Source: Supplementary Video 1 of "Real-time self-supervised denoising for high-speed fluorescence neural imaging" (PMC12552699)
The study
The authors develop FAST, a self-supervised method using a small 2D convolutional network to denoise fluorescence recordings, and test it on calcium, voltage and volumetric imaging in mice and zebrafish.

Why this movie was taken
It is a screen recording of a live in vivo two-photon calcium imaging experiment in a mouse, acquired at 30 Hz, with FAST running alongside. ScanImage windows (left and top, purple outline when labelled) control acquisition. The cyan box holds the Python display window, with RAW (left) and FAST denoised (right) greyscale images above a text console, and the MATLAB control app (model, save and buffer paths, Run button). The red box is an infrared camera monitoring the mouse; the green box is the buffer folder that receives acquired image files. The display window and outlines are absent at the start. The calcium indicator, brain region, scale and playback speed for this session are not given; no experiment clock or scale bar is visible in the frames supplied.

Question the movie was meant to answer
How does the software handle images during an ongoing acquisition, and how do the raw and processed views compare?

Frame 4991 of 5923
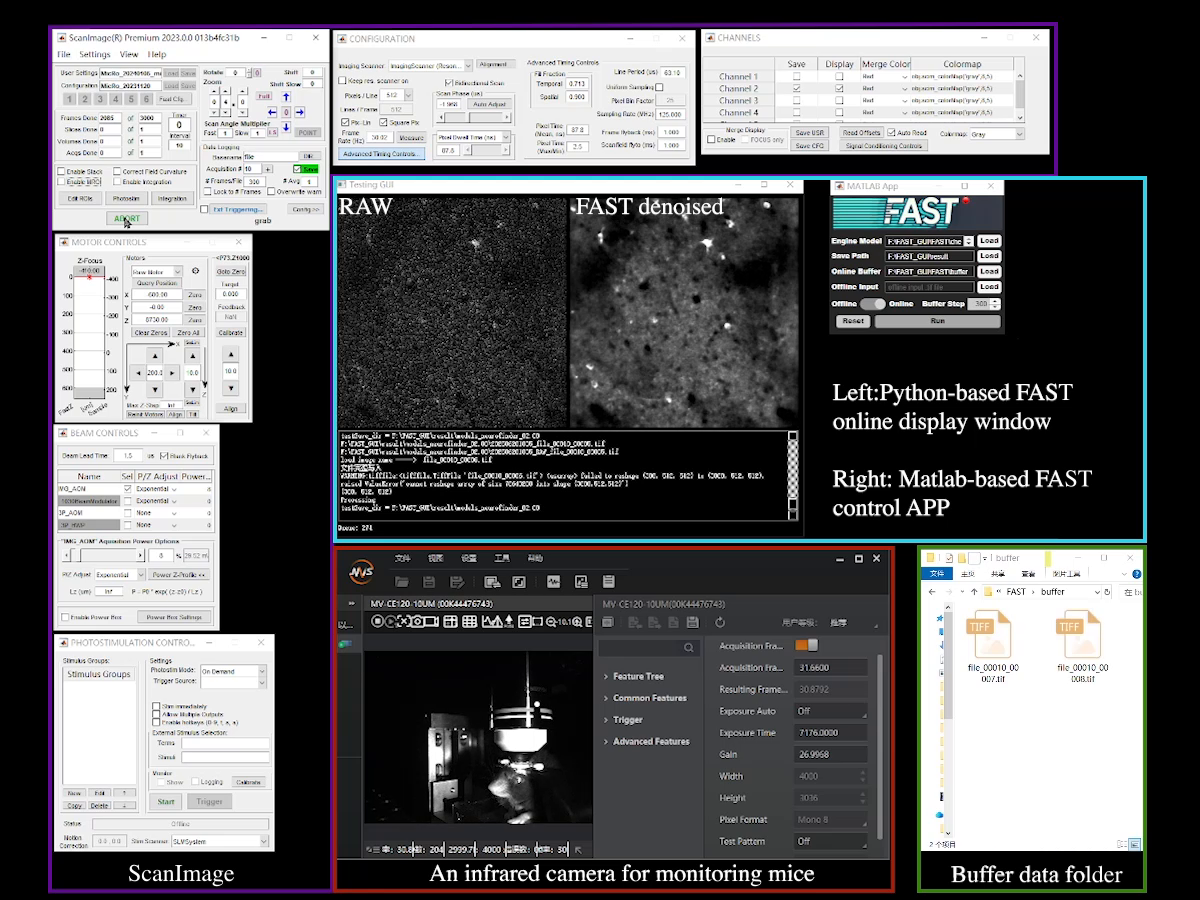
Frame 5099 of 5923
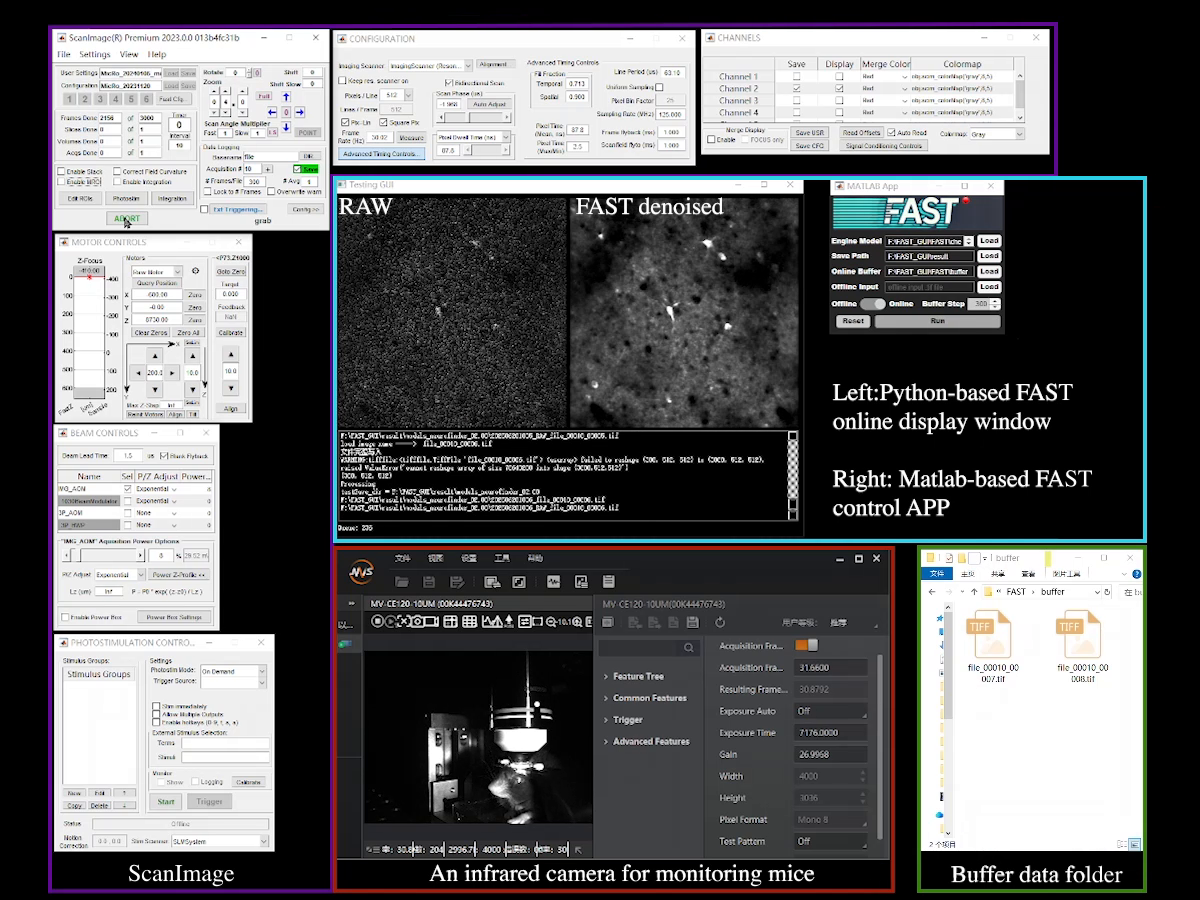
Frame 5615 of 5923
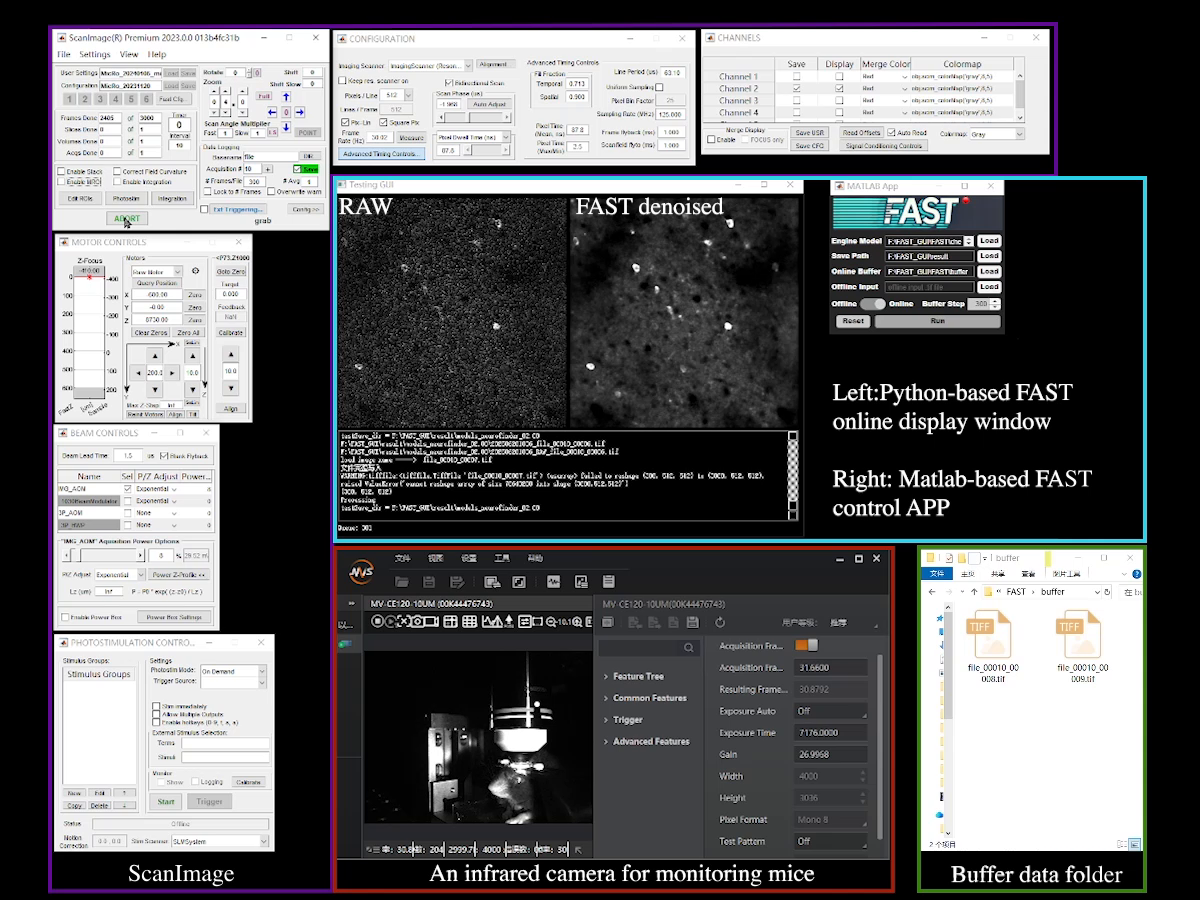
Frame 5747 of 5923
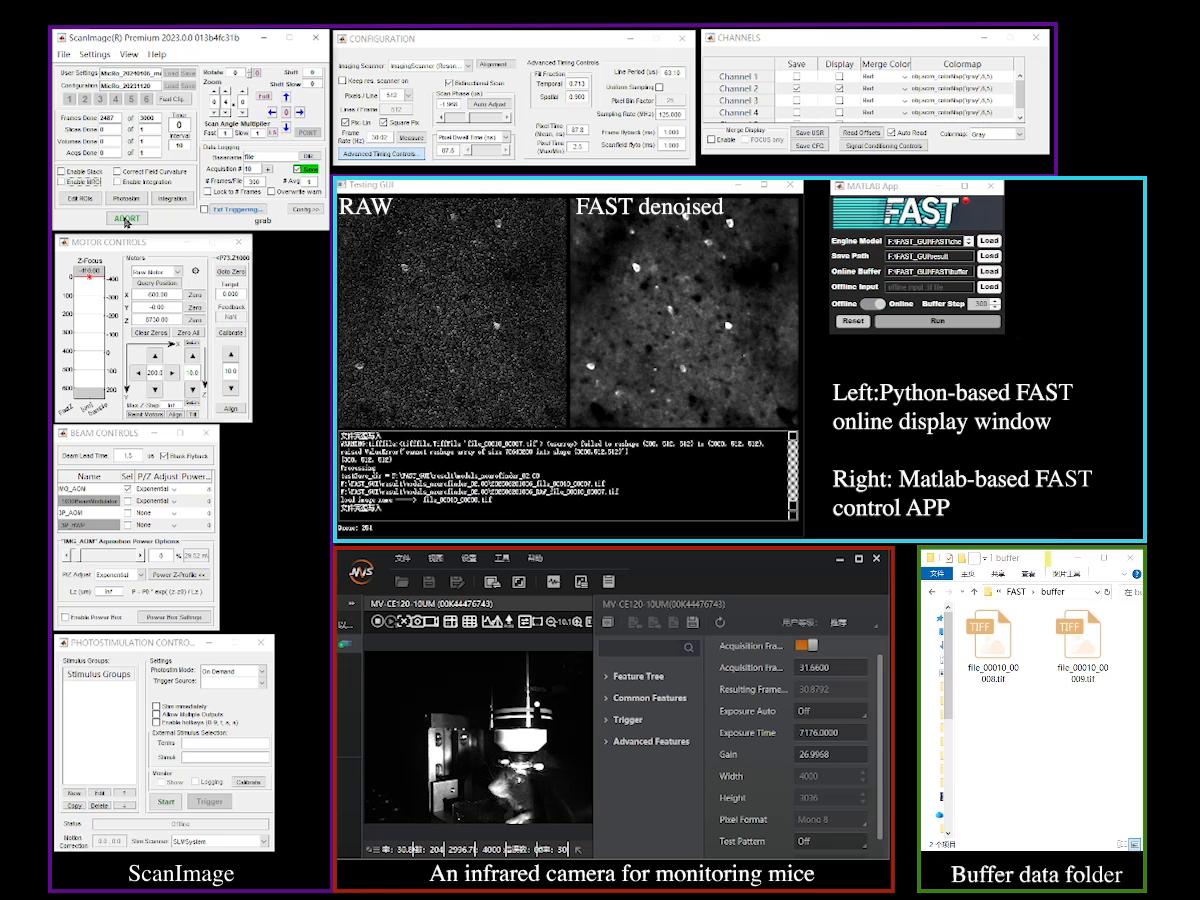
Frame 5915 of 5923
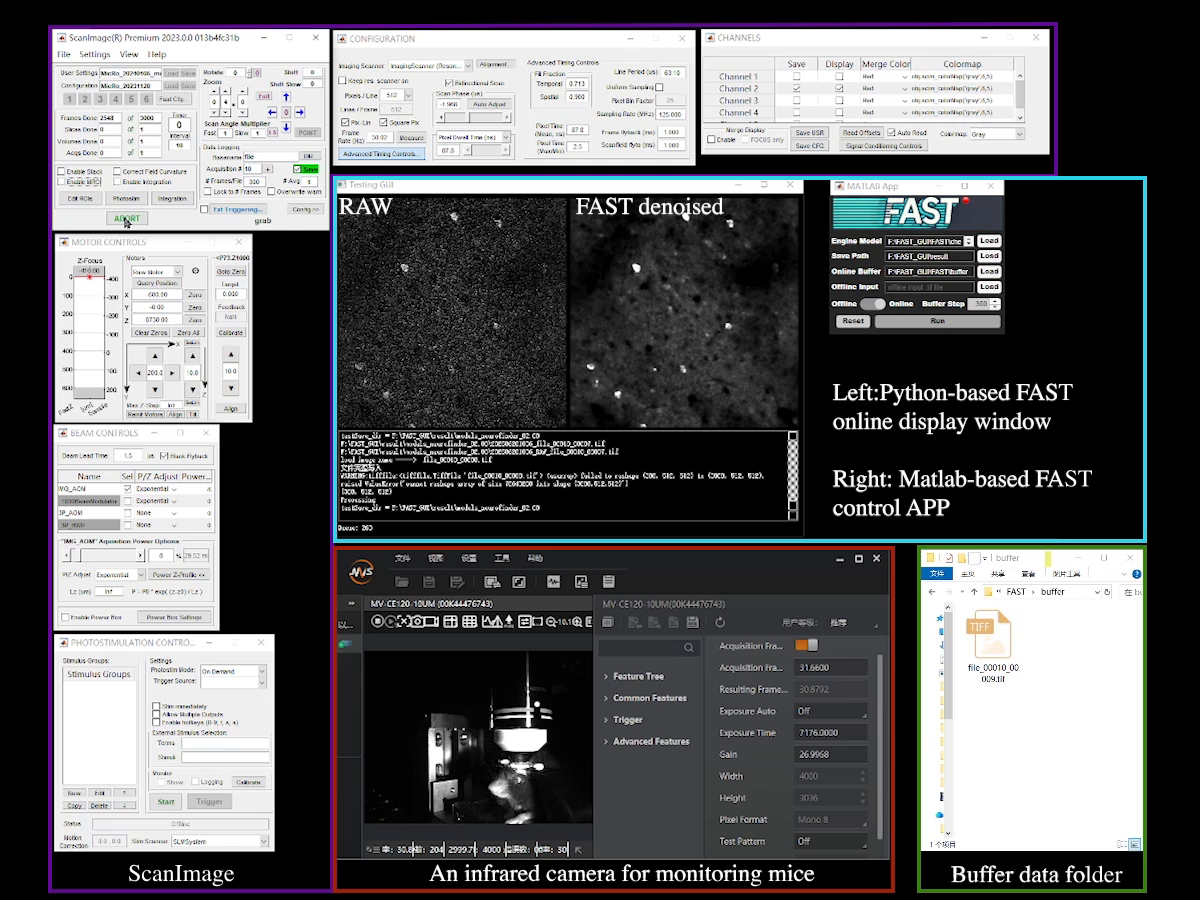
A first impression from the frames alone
Previously indistinct central neuron appears with calcium in soma and processes, then decays over about 6 s. Frame 5083 has no comparable central cell; frame 5099 shows a bright soma with tapering processes and a RAW counterpart. It then loses about two-thirds of its RAW signal over about 6 s of recorded time. The joint soma and process signal, after a period of few bright somata, could be a strong spike burst or a dendritic calcium plateau spreading with it. The onset lies in about 2 s of undisplayed activity, so the order of soma and process cannot be known here. Note 17 called this the sixth-to-seventh join. Counting joins, and the stated 20-22 s lag, fit the fifth-to-sixth join, near acquired frame 1500. The missing onset should therefore be in the saved fifth block or the start of the sixth.

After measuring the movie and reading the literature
Central neuron lights up during a display gap
One cell and its short branches in a live mouse brain really do light up between two shown frames and fade over about ten seconds, but the start falls where the display changes files and probably skips about two seconds, and a second cell in the same movie brightens just as fast in full view.

What cannot be tested comes first. There is no electrophysiology, cell label, z-stack or saved RAW file, so burst and plateau cannot be separated, and a focus change cannot be excluded.

What is seen is one cell. It is dark in all displayed time before the fifth-to-sixth join and bright after it. RAW carries this alone: soma minus surround is 5.4 +/- 4.7 before and 66-78 just after. A tapering tail and a short arm light with it. It is the largest of 39 rapid RAW onsets, found in 21 of 72 bright peaks. FAST saturates and rescales, so it was not used for size.

The reader's join is right. With cells masked, the six file joins are the six least similar steps of 433, and 5095 is the fifth. The lag is 21.6 s. Blurred queue digits suggest 240 of 300 frames shown, and 8 of 39 rapid onsets fall at joins against 2.8 expected, which fits missing time. A denoiser restart could also cause the dips.

The stated decay is too large: half remains at 5.6 s, 37% at 7.7 s, about 20% at 9.1 s, assuming 240 frames per block. The arm fades before the soma, as known for dendrites (PMC6974354).

The most useful comparison is a second process-bearing cell. It jumps from 14 to 92 between frames 3791 and 3811, where similarity is unremarkable. Its lower process rises too; its left process does not clearly rise. It also jumps at the 4385 join. So one of one comparison cell shows that a fast onset needs no gap. In Supplementary Video 2 one cell with a long process behaves likewise.

Several measurements went against my reading. Structure around the cell matches less well across this join (0.886) than in any of 318 within-block comparisons, though the other five joins are also low, 0.884-0.927. The field also changed near 4740, inside block 5, without the cell appearing. A late tail rise appears in RAW but not FAST.

An ordinary strong calcium transient is my reading, at about 78%; plateau and focus change are about 8% each. The source text passages, figures 1, 2 and 4 and supplements examined do not mention the cell. Joint soma-dendrite events are well known, and nothing of kind is new here. RAW files 5 and 6 would show the onset; a z-stack and electrophysiology would be needed for the cause.

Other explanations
1. Dendritic calcium plateau as main cause, about 8%. For: processes lit with soma, slow decay. Against: onset unseen, only proximal processes visible, soma outlasts arm. Arm RAW 28.8 to 6.9 to 2.4; soma 70.6 to 47.2 to 31.4 (5101-5121, 5361-5461, 5471-5601). No test here separates plateau from burst.
2. Axial movement exposing a bright cell, about 8%. For: lowest-range correlation at this join (0.886 local); earlier field change within block 5 (block means correlate 0.83 between 4391-4731 and 4741-5001), with shifts up to 1 px at 4720-5000. Against: all six joins have low values, the cell stays dark for the ~350 movie frames after that earlier change, the dark line persists, and the signal decays 80% in a retained field. No known focal step was available as positive control.
3. Glial event, about 5%. For: slow fading beside a vessel-like line, labelling not stated. Against: elongated body with few processes, and a fast onset bound of about 2 s.
4. Display scaling or denoiser invention, about 1%. FAST rescales, but RAW shows the event.
5. A slower rise than it looks: not exclusive of any of these. The step only bounds onset at about 2 s plus sampling.

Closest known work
PMC6974354 (passages opened) is nearest: GCaMP6s soma, trunk and tuft of layer 5 neurons in awake mouse V1; coupled global events are common, and soma rises and decays more slowly than dendrite. Same: joint signal, soma outlasting process. Differs: identified cells, distal dendrites, full time series. Nothing of kind is left as new; only this individual, unidentified cell.
PMC6428725 (passages opened): CA1 interneurons in awake mice, soma and dendrites rising together during locomotion. Differs: region and known cell class.
PMC13475495 (search opening only): CA3 slow global events as putative plateaus; not opened.
PMC12552699 (source, opened): Fig. 2 and Video 2 show process-bearing active cells in other data.

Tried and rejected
Soma-to-tail spread: RAW only, contradicted by FAST and by the arm. My first plane check (local correlation 0.88 read as reassuring) did not survive a matched 8-sample test: 0.886 is below 318 of 318 within-block values, so I no longer treat focus as excluded. Link to mouse movement: infrared movement at 3301-3541, about acquired 1254-1358, roughly 5 s before frame 1500; one event, untestable. Global background rise before the join: FAST median rises but RAW tissue/vessel ratio does not (2.3-2.4), so probably display scaling.

